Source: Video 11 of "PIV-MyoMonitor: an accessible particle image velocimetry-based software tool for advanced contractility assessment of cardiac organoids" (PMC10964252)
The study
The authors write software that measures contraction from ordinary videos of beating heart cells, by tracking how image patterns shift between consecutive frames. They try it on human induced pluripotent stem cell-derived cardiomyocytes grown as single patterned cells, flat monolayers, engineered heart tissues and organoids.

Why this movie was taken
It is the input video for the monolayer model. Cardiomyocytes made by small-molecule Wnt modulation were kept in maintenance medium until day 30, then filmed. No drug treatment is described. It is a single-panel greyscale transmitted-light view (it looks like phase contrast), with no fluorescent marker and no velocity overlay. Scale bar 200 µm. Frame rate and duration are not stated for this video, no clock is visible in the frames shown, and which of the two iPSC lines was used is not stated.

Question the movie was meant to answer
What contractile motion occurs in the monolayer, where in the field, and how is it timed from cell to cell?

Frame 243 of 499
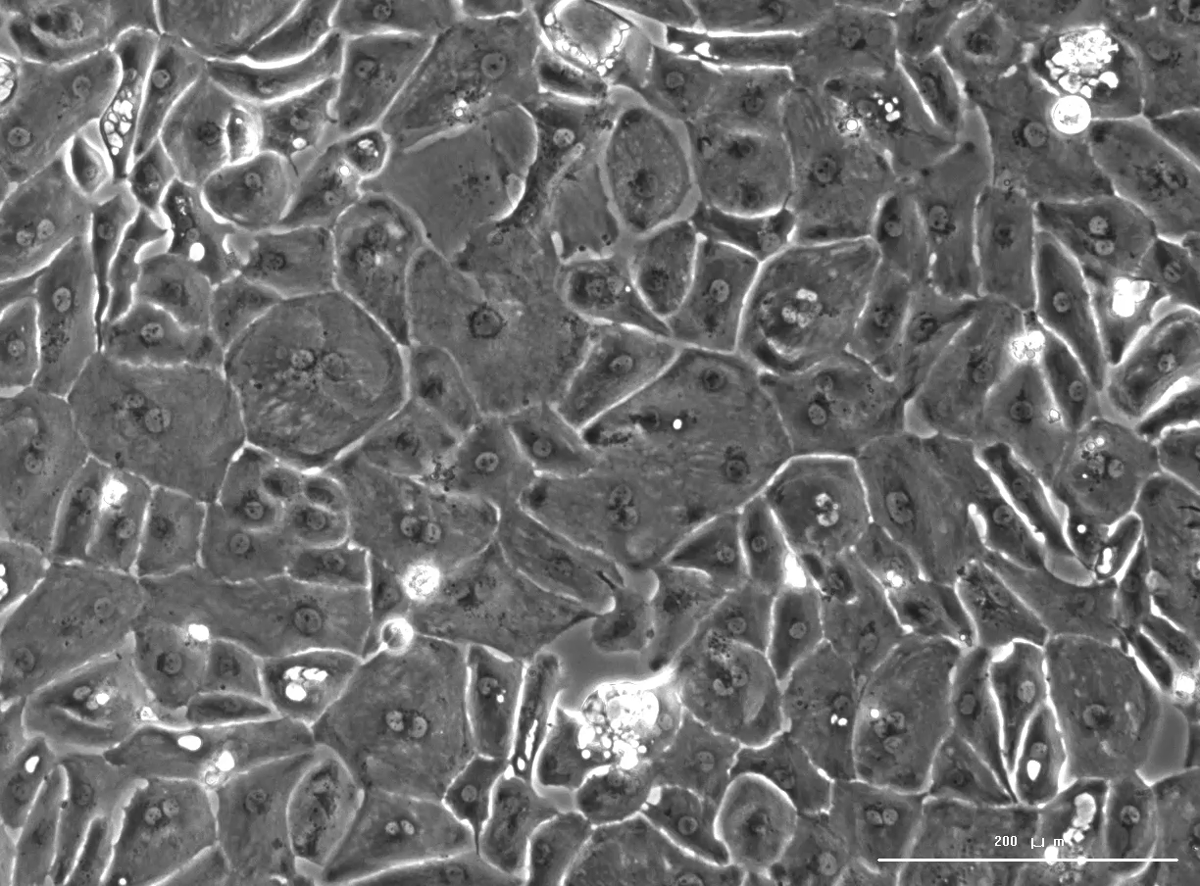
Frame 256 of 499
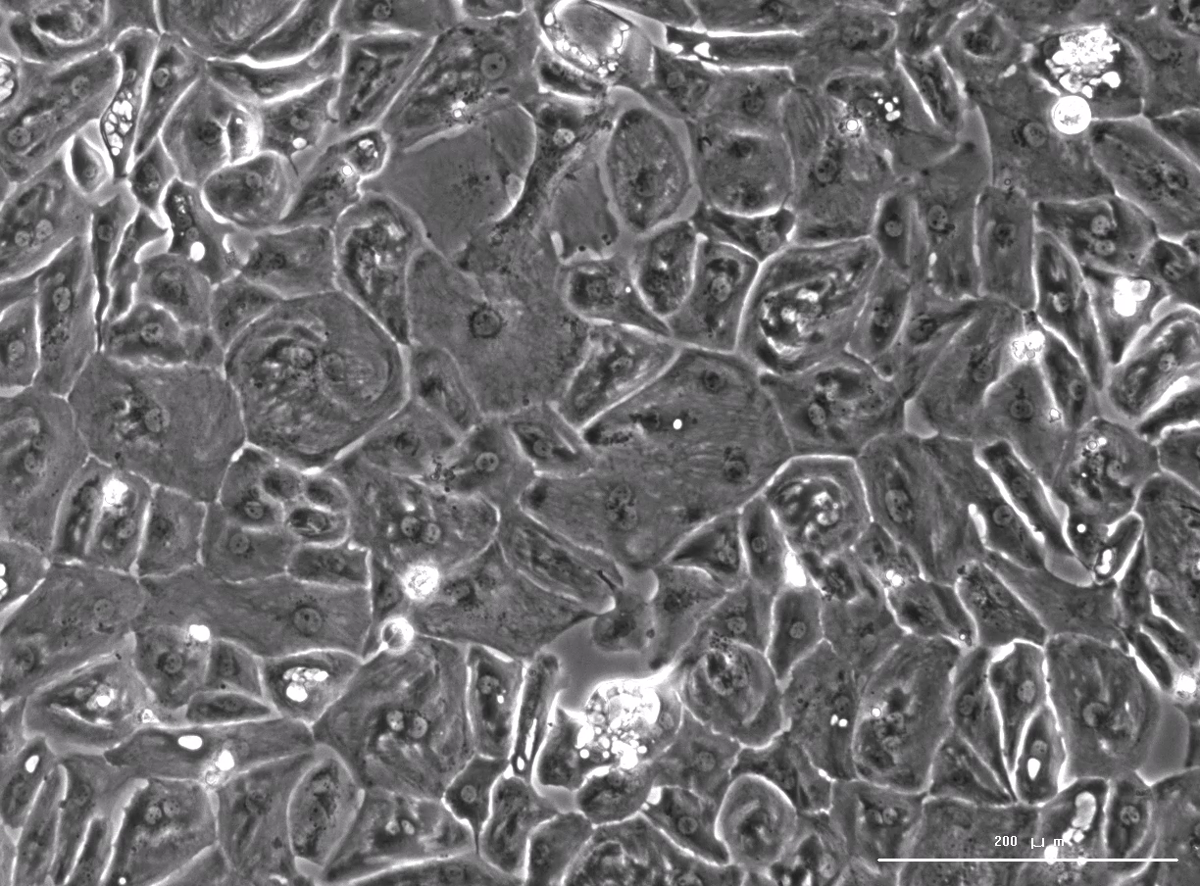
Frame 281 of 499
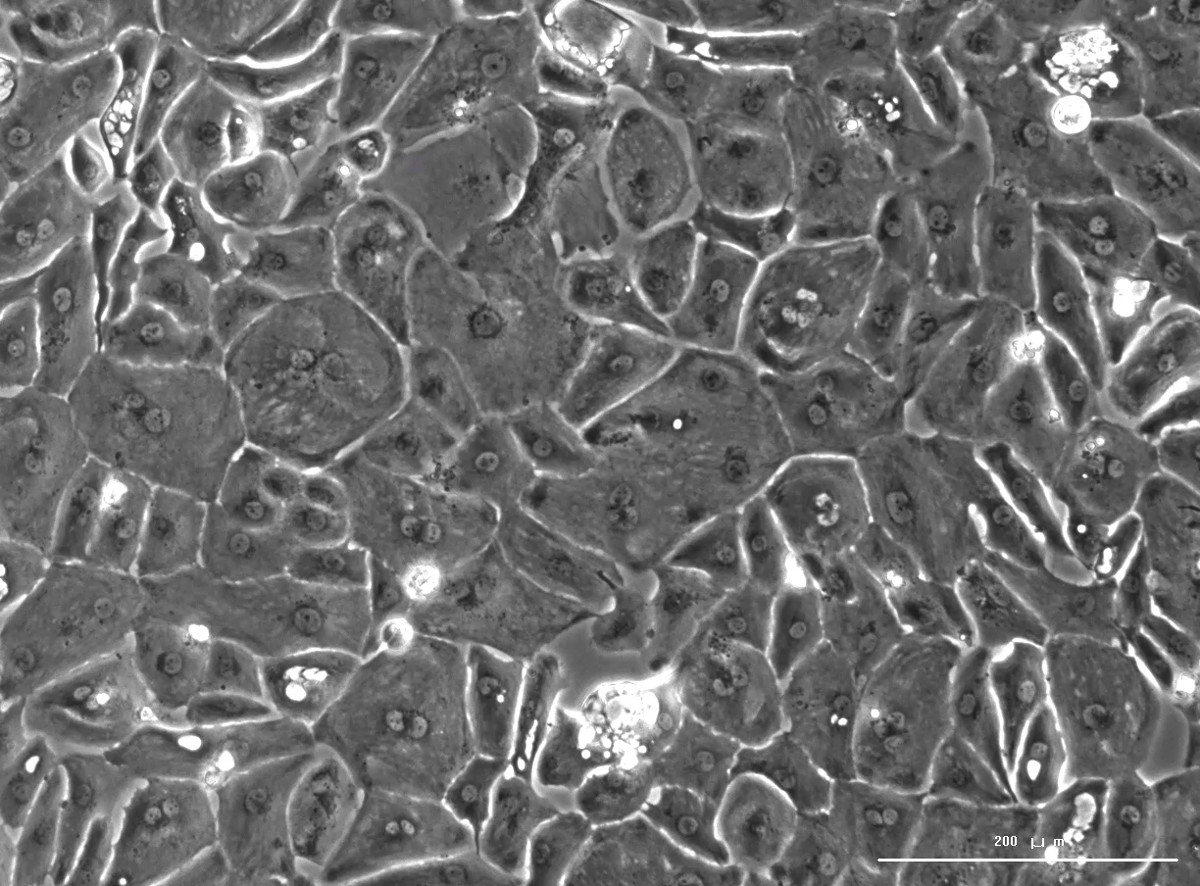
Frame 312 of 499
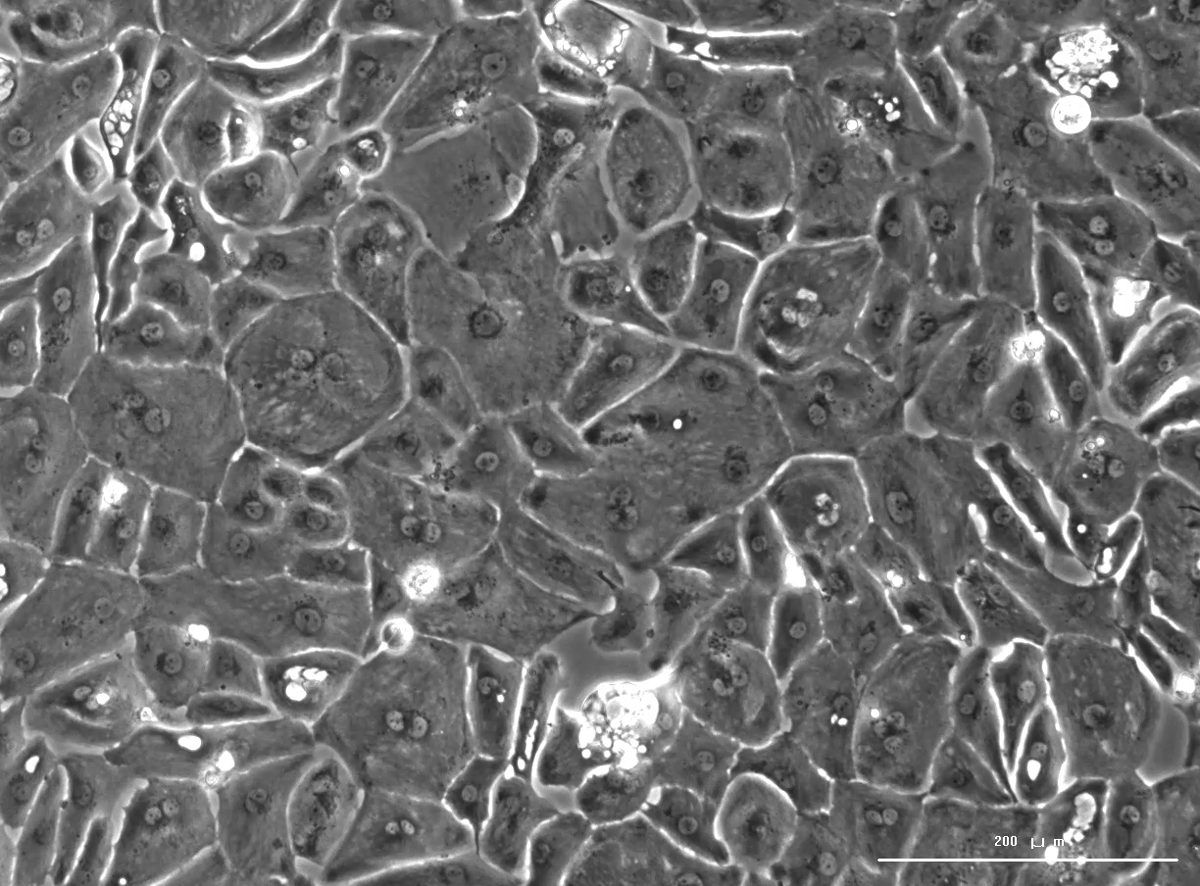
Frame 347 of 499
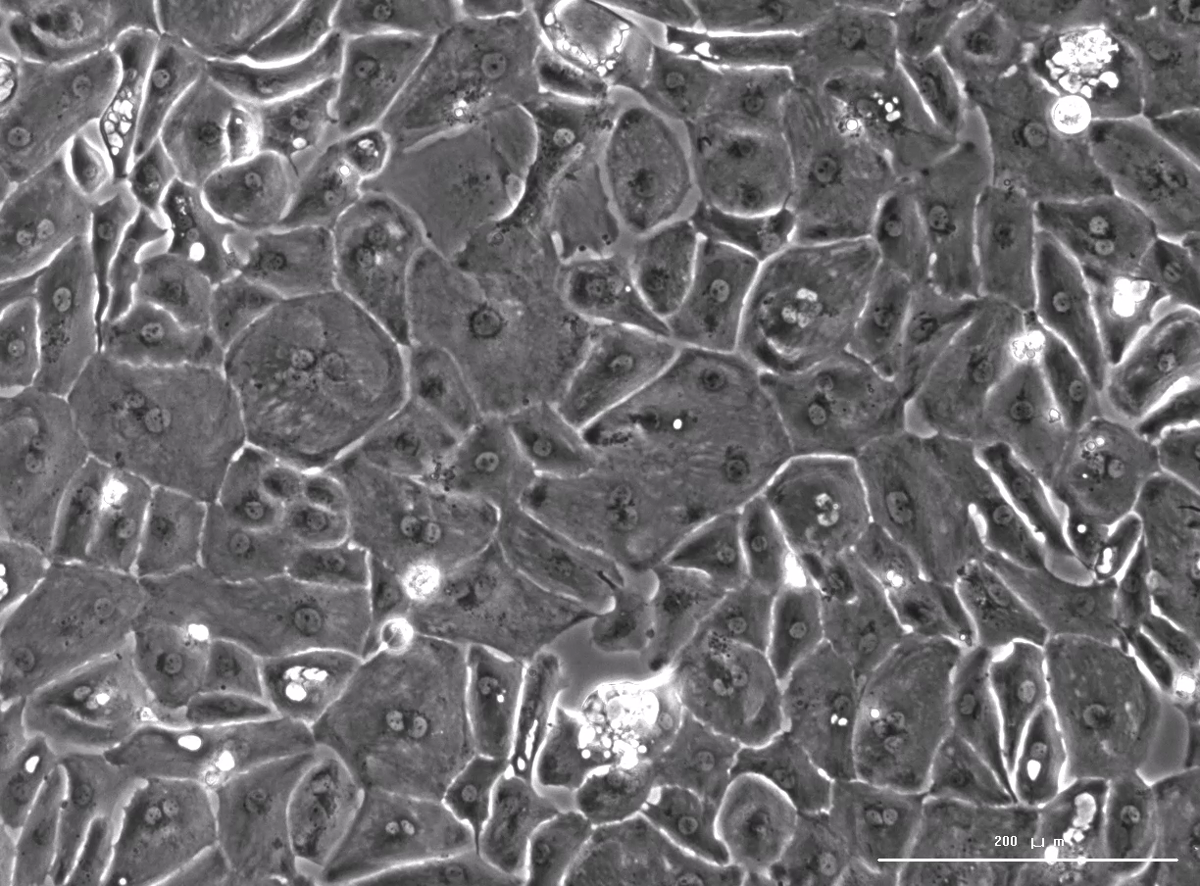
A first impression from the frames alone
The gap-side body seems to lose its phase and insert an extra twitch, then relock. My notes put its twitches near 124, 162, 194, 235, 263, 284-289, 310, 341, 383, 417 and 457. Around 235 to 341 the spacing shortens to roughly 23 to 31 frames, while the sheet holds about 37. The cycle that starts at 252 contains two twitches, one weak at 263 and one running into the next beat; the later ones return to about 16 to 22 frames after onset. A one-for-one aftercontraction does not predict this. Inference: the body may be an intrinsic oscillator only weakly entrained by the sheet, showing a phase slip. Several independent calcium-release sites in one damaged cell, or two overlapping cells in the cluster, could look the same.

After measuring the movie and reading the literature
Damaged-looking heart cell twitches between beats
In a beating sheet of human heart cells, one bubble-filled cell beside a bare patch twitches with 11 of 13 sheet beats and also by itself in the pauses, and the two beats it misses are the two that come right after one of its solo twitches.

What cannot be tested comes first. This movie has no calcium or voltage signal, no block of coupling, no silencing of the sheet, and no second monolayer recording. Cause and free-running rate therefore stay open.

What is seen is clear. A bright, vacuole-filled body beside a cell-free gap twitches alone between sheet beats while its neighbours are still. The sheet beats every 36.8 +/- 0.6 frames, about 2.3 s by the paper's rate. Fourteen extra twitches stand 11 to 26 SD above quiet frames. The cycle starting at 252 contains two, a small one at 263 and a larger one at 284 that runs into beat 289. That is the reader's observation, and it holds.

The reader's reading needs changing. Twitches at 28, 57 and 83 were missed, so short spacing and a twitch running into a beat both occur earlier too. More important, the body makes its own twitch at 11 of 13 sheet beats. The two missed beats, 32 and 289, are those that began 4 and 5 frames after an extra twitch; with 10 frames or more, capture succeeded (p 0.013). Direct subtraction of onset images supports this (r 0.81 to 0.85 at all 11 beats, sharing one reference). So the body is followed closely by the sheet's rhythm, not weakly entrained. Extra twitches are clustered in phase (p 0.004; p 0.00005 without the extrapolated first event).

Two accounts remain. In one, a stressed cell makes spontaneous aftercontractions and is briefly refractory. In the other, an oscillator near 2:1 is captured by the sheet and sometimes slips. Delay scatter does not decide: it is slightly smaller from the last own twitch, and the order reverses without one event. Against a simple block, the twitches after both missed beats came unusually late from the body's own last twitch (29 and 26 frames), as if the missed beat still had an effect. Against simple aftercontraction, delays run from 11 to 32 frames.

Three other vacuolated or refractile bodies also twitch between beats, but four others traced do not clearly do so. A left-edge body shows one strong own twitch at a beat, in the cycle with its longest recovery (p 0.077). It responds little at 14 frames, so its recovery time differs and no shared rule is claimed.

The paper says only that contraction is unsynchronised, and its trace is flat between beats. Spontaneous contractions with refractoriness, up to three per cycle, are known in drug-treated rat trabeculae (PMC6062622). What is left is a small human, undrugged, single-body case with two missed beats.

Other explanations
1. Intrinsic oscillator captured or reset by the sheet, near 2:1, with slips at 28-32 and 263-289 (about 28%). For: mean interval of all own twitches is 18.5 frames, half a sheet cycle. Delay scatter does not separate it from rival-free aftercontraction: SD 5.1 frames from the beat, 4.6 from the last own twitch; leaving out 284 reverses this, 3.6 against 4.8. Against the reader's 'weakly entrained': 11 of 13 beats capture it, and own intervals range from 10 to 29 frames.
2. Several release sites or two overlapping cells (about 10%). Most isolated twitches match one template at 0.84 to 0.97, but 263 (0.64) and 341 (0.74) match less well, so another site for these is not excluded.
3. Passive drag: rejected, neighbours are still at 263 and 284-287.
4. Relaxation rebound at 263: unlikely. The coefficient is at baseline, then jumps from -0.09 to 0.53; but bumps up to 0.33 (beat 215) occur at a similar stage.
5. Codec: rejected as the source of the events; keyframe steps are small and field-wide, but they blur onsets.

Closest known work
Nearest: PMC6062622 (opened at passages). Rat trabeculae in isoproterenol and caffeine make spontaneous contractions after the stimulated twitch, up to three per cycle, after a refractory period and at preferred latencies. Same: extra contractions in the pause, clustered delays, sometimes more than one. Left as new: an undrugged human stem-cell sheet, one local body, and missed beats right after a spontaneous twitch (2 events).
PMC12900431 (opened at passages): phase resetting, N:M locking and parasystole modelling from hiPSC-CM spheroids. Same: a spontaneously active human heart-cell unit under periodic drive. Differs: optogenetic stimulation of spheroids, not one body in a sheet.
PMC9842683 (opened at passages): saponin-injured rat heart cells show fast calcium waves with oscillatory contraction and do not respond to stimulation; this body does follow the sheet.
Not opened, search results only: PMC9299844 (multiphasic contraction of hiPSC-CM monolayers on rigid surfaces); PMC5684290 (coupled cardiomyocytes follow the steadier cell).

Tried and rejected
Independent clock: phases too clustered, though only 14 events. Larger twitch with longer recovery: weak (rho 0.55, p 0.04 from the beat; rho 0.50, p 0.08 from the last own twitch), not claimed. Choosing between aftercontraction and oscillator by delay scatter: undecided. One recovery rule shared by two bodies: dropped, because recovery times disagree and the second body rests on one event. Own twitch at sheet beats in the top and top-right bodies: not readable, templates mix with the sheet beat. Subtracting the two missed beats from each other gave -0.51 at onset, -0.16 one frame later and 0.15 two frames later, so they differ at onset; alignment and the tail of the preceding twitch may explain this (inference). Dense optical flow computed, not used: the body is saturated.

